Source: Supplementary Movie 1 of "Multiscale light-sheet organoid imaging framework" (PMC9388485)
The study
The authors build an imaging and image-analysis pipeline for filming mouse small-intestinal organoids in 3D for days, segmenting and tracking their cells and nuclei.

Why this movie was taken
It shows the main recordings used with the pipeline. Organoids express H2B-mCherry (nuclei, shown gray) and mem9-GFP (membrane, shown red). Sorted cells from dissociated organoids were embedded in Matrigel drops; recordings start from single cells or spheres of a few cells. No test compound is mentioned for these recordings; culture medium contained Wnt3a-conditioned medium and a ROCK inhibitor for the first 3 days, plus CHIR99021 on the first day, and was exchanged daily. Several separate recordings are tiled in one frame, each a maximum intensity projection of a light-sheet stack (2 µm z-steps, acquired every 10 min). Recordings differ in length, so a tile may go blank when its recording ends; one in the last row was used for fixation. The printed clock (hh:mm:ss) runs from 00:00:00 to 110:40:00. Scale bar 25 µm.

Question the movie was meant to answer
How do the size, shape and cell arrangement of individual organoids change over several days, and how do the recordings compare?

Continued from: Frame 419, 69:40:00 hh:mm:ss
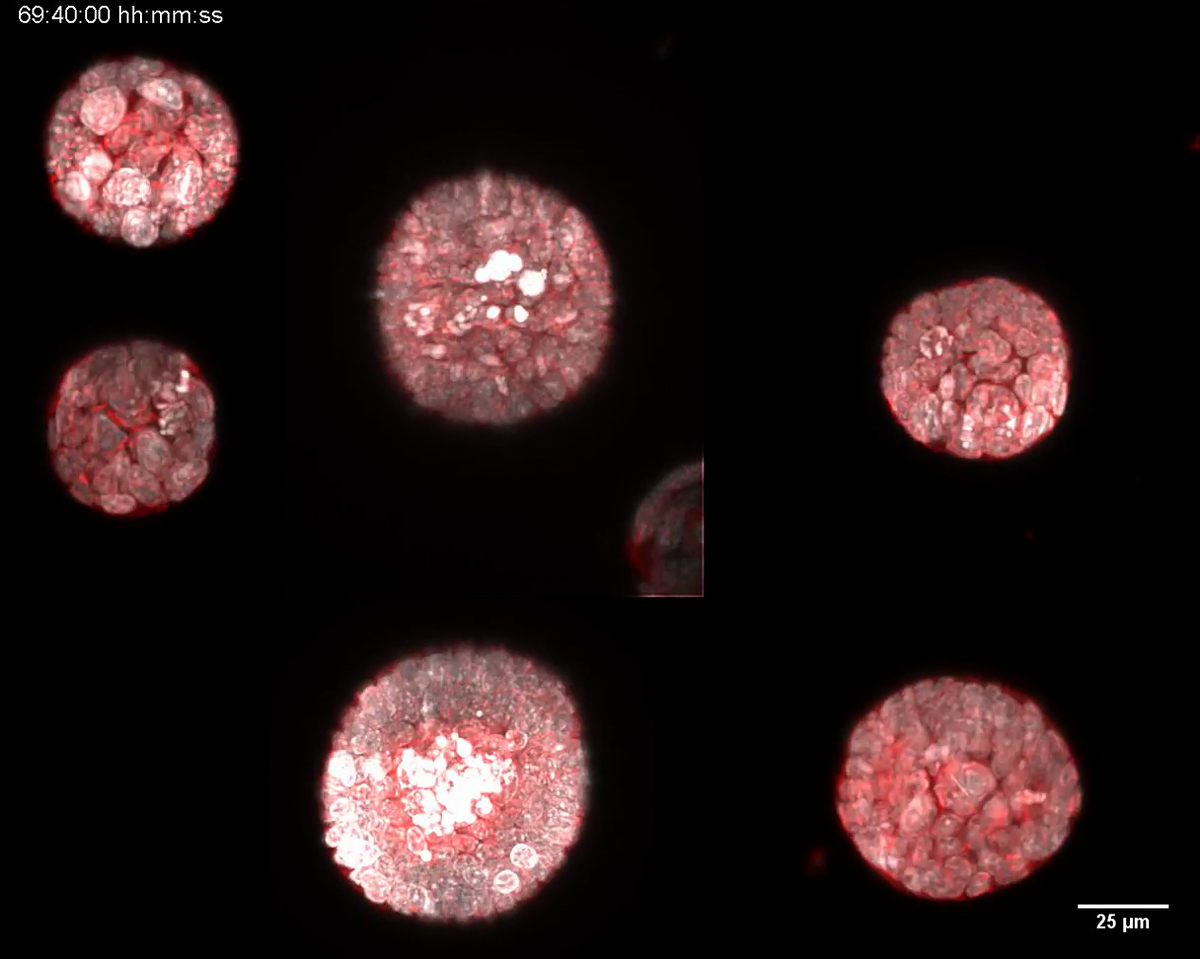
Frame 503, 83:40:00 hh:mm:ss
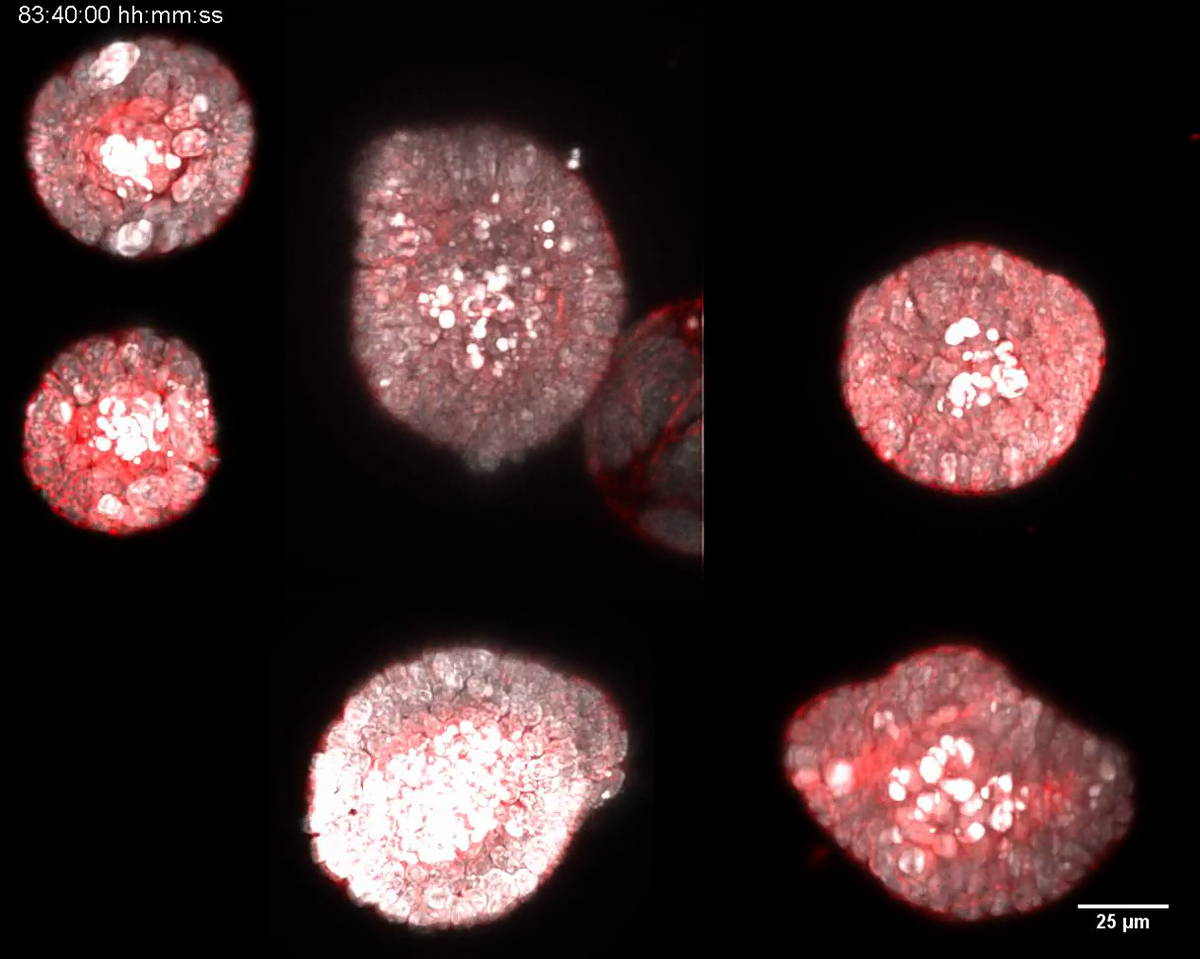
Symmetry is now breaking: the lower-right clone changes from a rounded cyst into a lobed body about 97 µm long, with outward bulges clear by 77-79 h and deepening. These are candidate crypt buds. In other intestinal organoids, Paneth cells and local apical constriction precede budding, but no marker here identifies crypt fate. The big sphere pushes out a bulge on one side from about 79 h; it protrudes roughly 12-15 µm and carries only about half the H2B signal of the remaining rim, so it too is a bud candidate. The upper-middle clone becomes angular and tapered; contact with a neighbouring organoid may contribute to that shape.

Shedding is now widespread. Compact H2B bodies, some crescent-shaped like apoptotic chromatin, appear in the upper-left and right clones by about 75 h and in the smaller left and lower-right clones at about 79 h, then gather centrally, supporting lumens there too. The right clone still grows from about 52 to 72 µm. The smaller left clone's speckled mem9-GFP returns abruptly at about 72 h, a day after its first onset, as a daily medium exchange could cause. If the clock matches culture time, ROCK inhibitor and Wnt3a withdrawal after three days could restore contractility and favour differentiation, but earlier shedding in the big spheres shows withdrawal is not required.

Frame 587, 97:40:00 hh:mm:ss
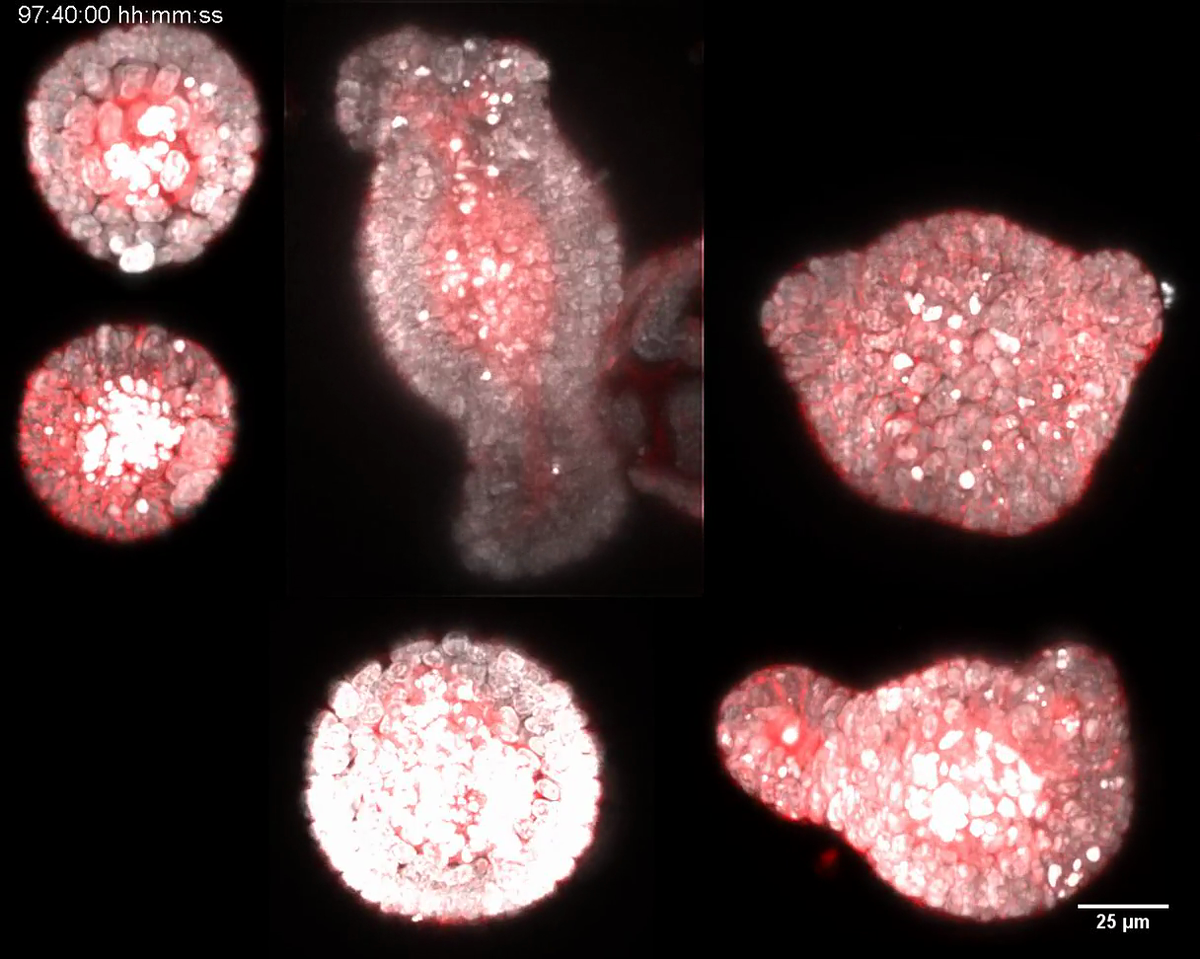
Three clones now show the step from cyst to crypt-like buds, and the big sphere probably hides a fourth case. The upper-middle clone lengthens from about 95 to 153 µm while its width barely changes. Its lower end narrows into a bud by 93 h, and the upper neck sharpens within about two hours, too fast for proliferation alone. Apical constriction and osmotic lumen shrinkage, which drive budding in other intestinal organoids (PMC11999871), are likely causes. Its mem9-GFP extends from the central core into the lower bud, perhaps a continuous apical surface.

In the lower-right clone, one lobe becomes necked, its membrane focus suggesting a small apical lumen. The right clone reaches 112 µm across, with one shoulder by 88 h and another later; its shed bodies disperse.

The big sphere's H2B-dim bulge keeps its height of about 12-14 µm until 92 h, then slides along the rim toward the lower side, blurs and is out of sight by 95 h. A bud turning behind a rotating organoid fits this better than retraction or loss; the authors' description also leaves this organoid among those that bud. It names both left clones, still round here, as enterocysts, which in other work lack Paneth cells.

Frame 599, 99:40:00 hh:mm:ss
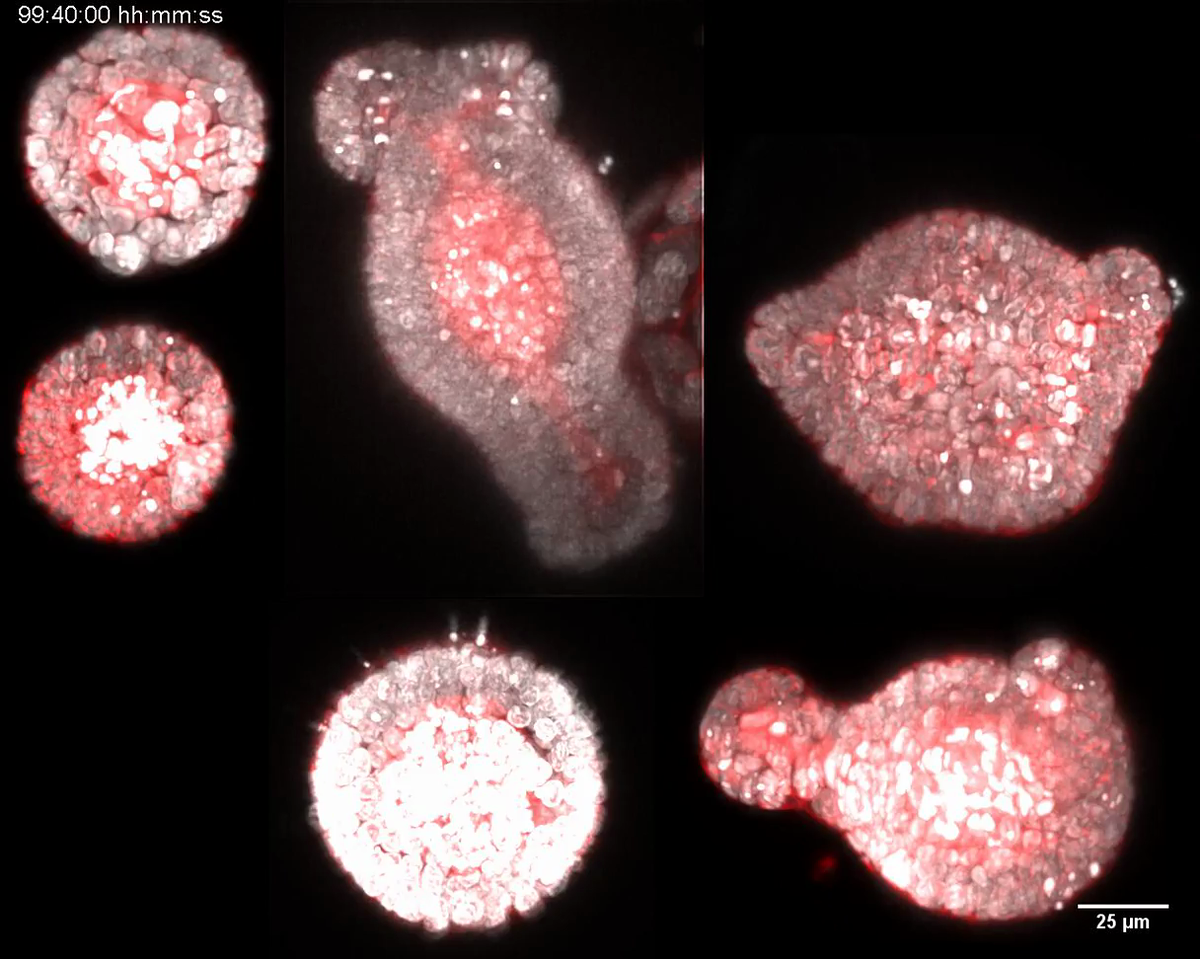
Budding is now remodelling existing epithelium more than adding to it. The upper-middle clone keeps its length at about 153 µm, but its lower bud swings toward the neighbouring organoid and its upper end separates into two lobes. Membrane signal runs from the central core toward both ends, widening in the lower bud and forking above. This strengthens the case for one branching apical surface, though reorientation may expose it. Uneven apical constriction and tension at the necks are likely drivers.

The lower-right clone's main bud stands farther from the body and its opposite lobe becomes necked. In the right clone, one shoulder also becomes a small knob while the other sharpens.

The big sphere stays near 80 µm but appears to rotate: bright bodies on its outer surface travel from its lower side around to the top in about 80 minutes, then pause. In other cysts, collective crawling on matrix drives such rotation. This makes rotation a likelier explanation for its lost bulge. Both left clones remain round.

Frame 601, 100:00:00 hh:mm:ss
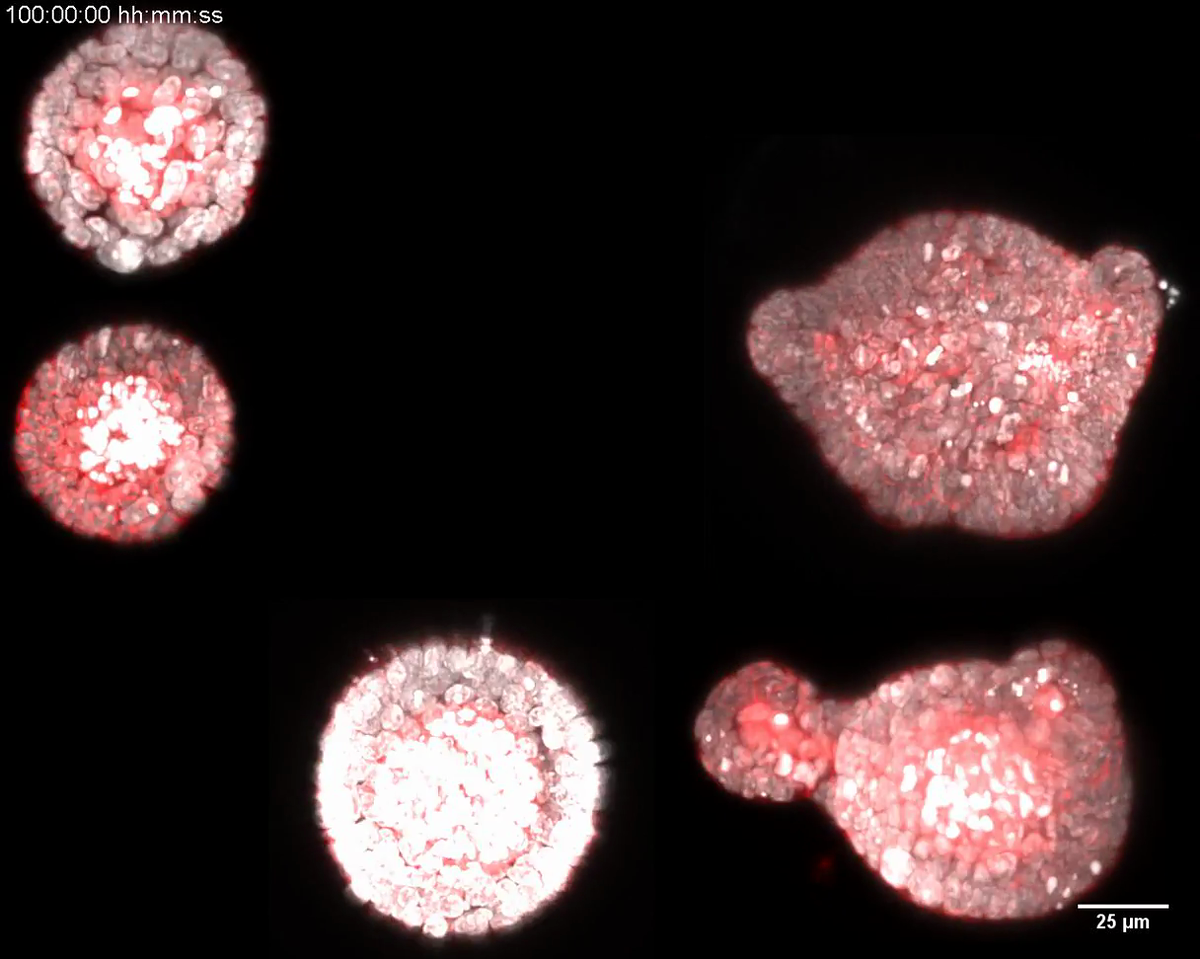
The upper-middle clone has not died or collapsed: its recording has ended, so whether its forked upper end and lower bud matured into crypts cannot be followed. In its last view it was intact, with most bright, probably dead bodies in the membrane-rich core and the upper lobes. It was not in the last row, so fixation is not the likely reason.

The surviving budded clones hold their shape over these 20 minutes. In the right clone, the blunt left knob keeps almost the same width, about 26 µm just behind its tip, so the narrowing that shaped it over the previous two hours has paused. The bright H2B bodies inside take up new positions, probably loose dead cells drifting in lumen fluid, though the organoid may have tilted.

The lower-right clone's main bud looks slightly rounder, with a neck around 30 µm wide, but this small change is within the variation between successive frames. Its opposite lobe blends into the body for now, which may reflect viewing angle. The two enterocysts stay round, and the big sphere shows no bud in this view.

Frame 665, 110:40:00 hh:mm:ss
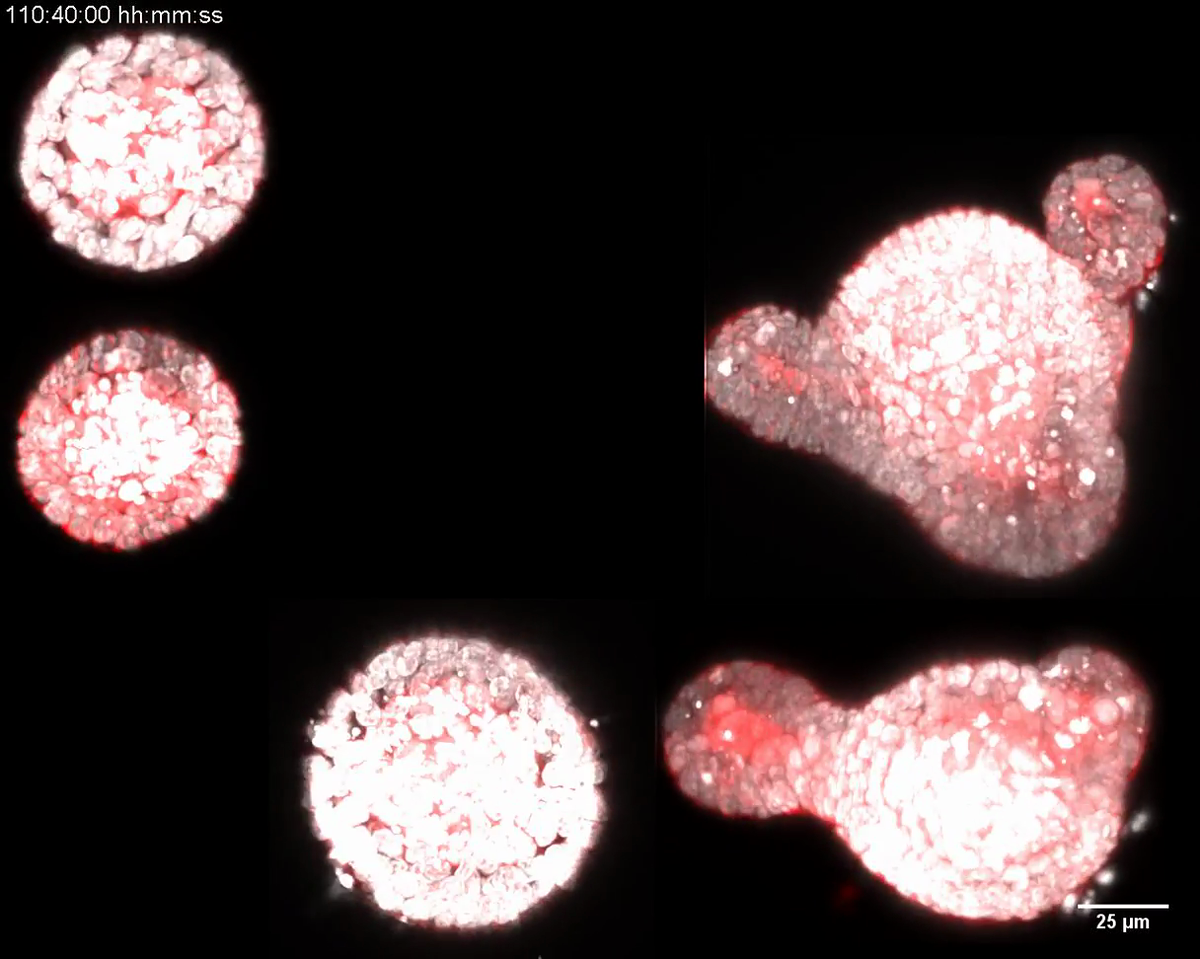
The budded clones are separating into two kinds of tissue, resembling crypt and villus domains. The right clone's two knobs become necked buds, the upper about 33 µm wide, while a third, broad lobe grows below and the body rounds. The left bud reaches the edge of the recorded volume and is cut off there. Mem9-GFP foci inside the side buds suggest narrow apical lumens.

H2B-mCherry roughly doubles across this clone's upper body from about 100 h, while its lower lobe rises only slightly; the lower-right clone shows the same split, its main bud staying level. H2B is long-lived, so dividing crypt-like cells may dilute it while cells leaving the cycle accumulate it. Reporter expression could also differ, and the right body's steepest rise, within about 80 minutes near 108 h, followed by a partial dip, suggests tissue compaction or overlap in projection adds to it.

The lower-right clone's main bud lengthens on a broader neck. Its opposite lobe is again distinct, so its earlier blending was not loss.

The two left enterocysts brighten but barely grow and never bud, as expected if they lack Paneth cells, though no fate marker shows this here. The big sphere also stays near 80 µm; its earlier bulge does not return to view.

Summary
Single intestinal epithelial cells, or small groups, rebuild a polarised epithelium that can form crypt-like buds. H2B-mCherry reports division and death; mem9-GFP outlines cells. Founders re-entered the cycle asynchronously by 14 h, and all living clones were proliferating by 28 h, with sisters partly synchronous. By 42 h they were rounded, with nuclei outward; the lower-right clone had a central membrane focus, probably its future lumen. From about 49 h in the left sphere and 58-63 h in its neighbour, compact chromatin collected centrally, suggesting dying cells shed into a lumen. Other clones followed by 84 h, while division still outpaced loss. The lower-right clone became lobed by 77-79 h, the big sphere carried a dim bulge from about 79 h, and the upper-middle and right clones shaped buds from about 88-93 h. Necks narrowed within a few hours, pointing to contraction or lumen shrinkage rather than growth alone. By 110:40, two clones combined H2B-bright bodies with dimmer, necked buds. Wnt activation and ROCK inhibition probably supported the start, but neither was tested.

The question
Partly answered. All seven recordings grew from founders of one to a few cells (00:00) into rounded clones (42:00), then diverged. Three budded plainly: the upper-middle clone reached about 153 µm in length (97:40), and the right and lower-right clones ended at least 125-135 µm long (110:40), the right one cut by its recording edge. The big sphere had one bulge (79-94 h) that passed out of view and ended about 80 µm across; the authors' description leaves it among four budding organoids. The two left clones, named there as enterocysts, stayed round at about 62-70 µm with little late growth. The left sphere was fixed at 55:20, round and about 67 µm. Nuclei moved outward, and dead cells gathered inside (69:40). Size and outline are clear, but projections leave lumen shape, cell number and volume uncertain, and the causes of divergence untested.

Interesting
1. H2B-mCherry stays low in buds but roughly doubles in the right clone's body (100:00 to 110:40) and rises in the enterocysts. Dividing crypt-like cells may dilute it while arrested cells accumulate it. The contrast is clear, but its cause is uncertain because expression, compaction and overlap also matter. EdU with Lgr5, lysozyme and Aldolase B staining, plus H2B pulse-chase, would test this.

2. A bud can vanish by rotation. The big sphere's bulge was about half as H2B-bright as its rim, like the other buds, kept its height, then slid along the rim and disappeared (92-95 h); later, surface bodies circled the organoid in the same sense. Rotation is likely, with moderate confidence. Tracking nuclei in the 3D stacks would show whether the bud persisted and whether cells crawl collectively.

3. The upper-left enterocyst carried oversized nuclei, one of which condensed a chromosome mass about 17 µm across and divided at 40 h. Polyploidy after failed cytokinesis or nuclear fusion is possible, with good confidence in the size difference and low confidence in the cause. It need not explain the lack of buds: a companion movie of the lower-right, budding organoid follows progeny of merged nuclei into a bud and then the lumen. Retrace divisions in the 3D stacks, and measure nuclear volume and DNA content.

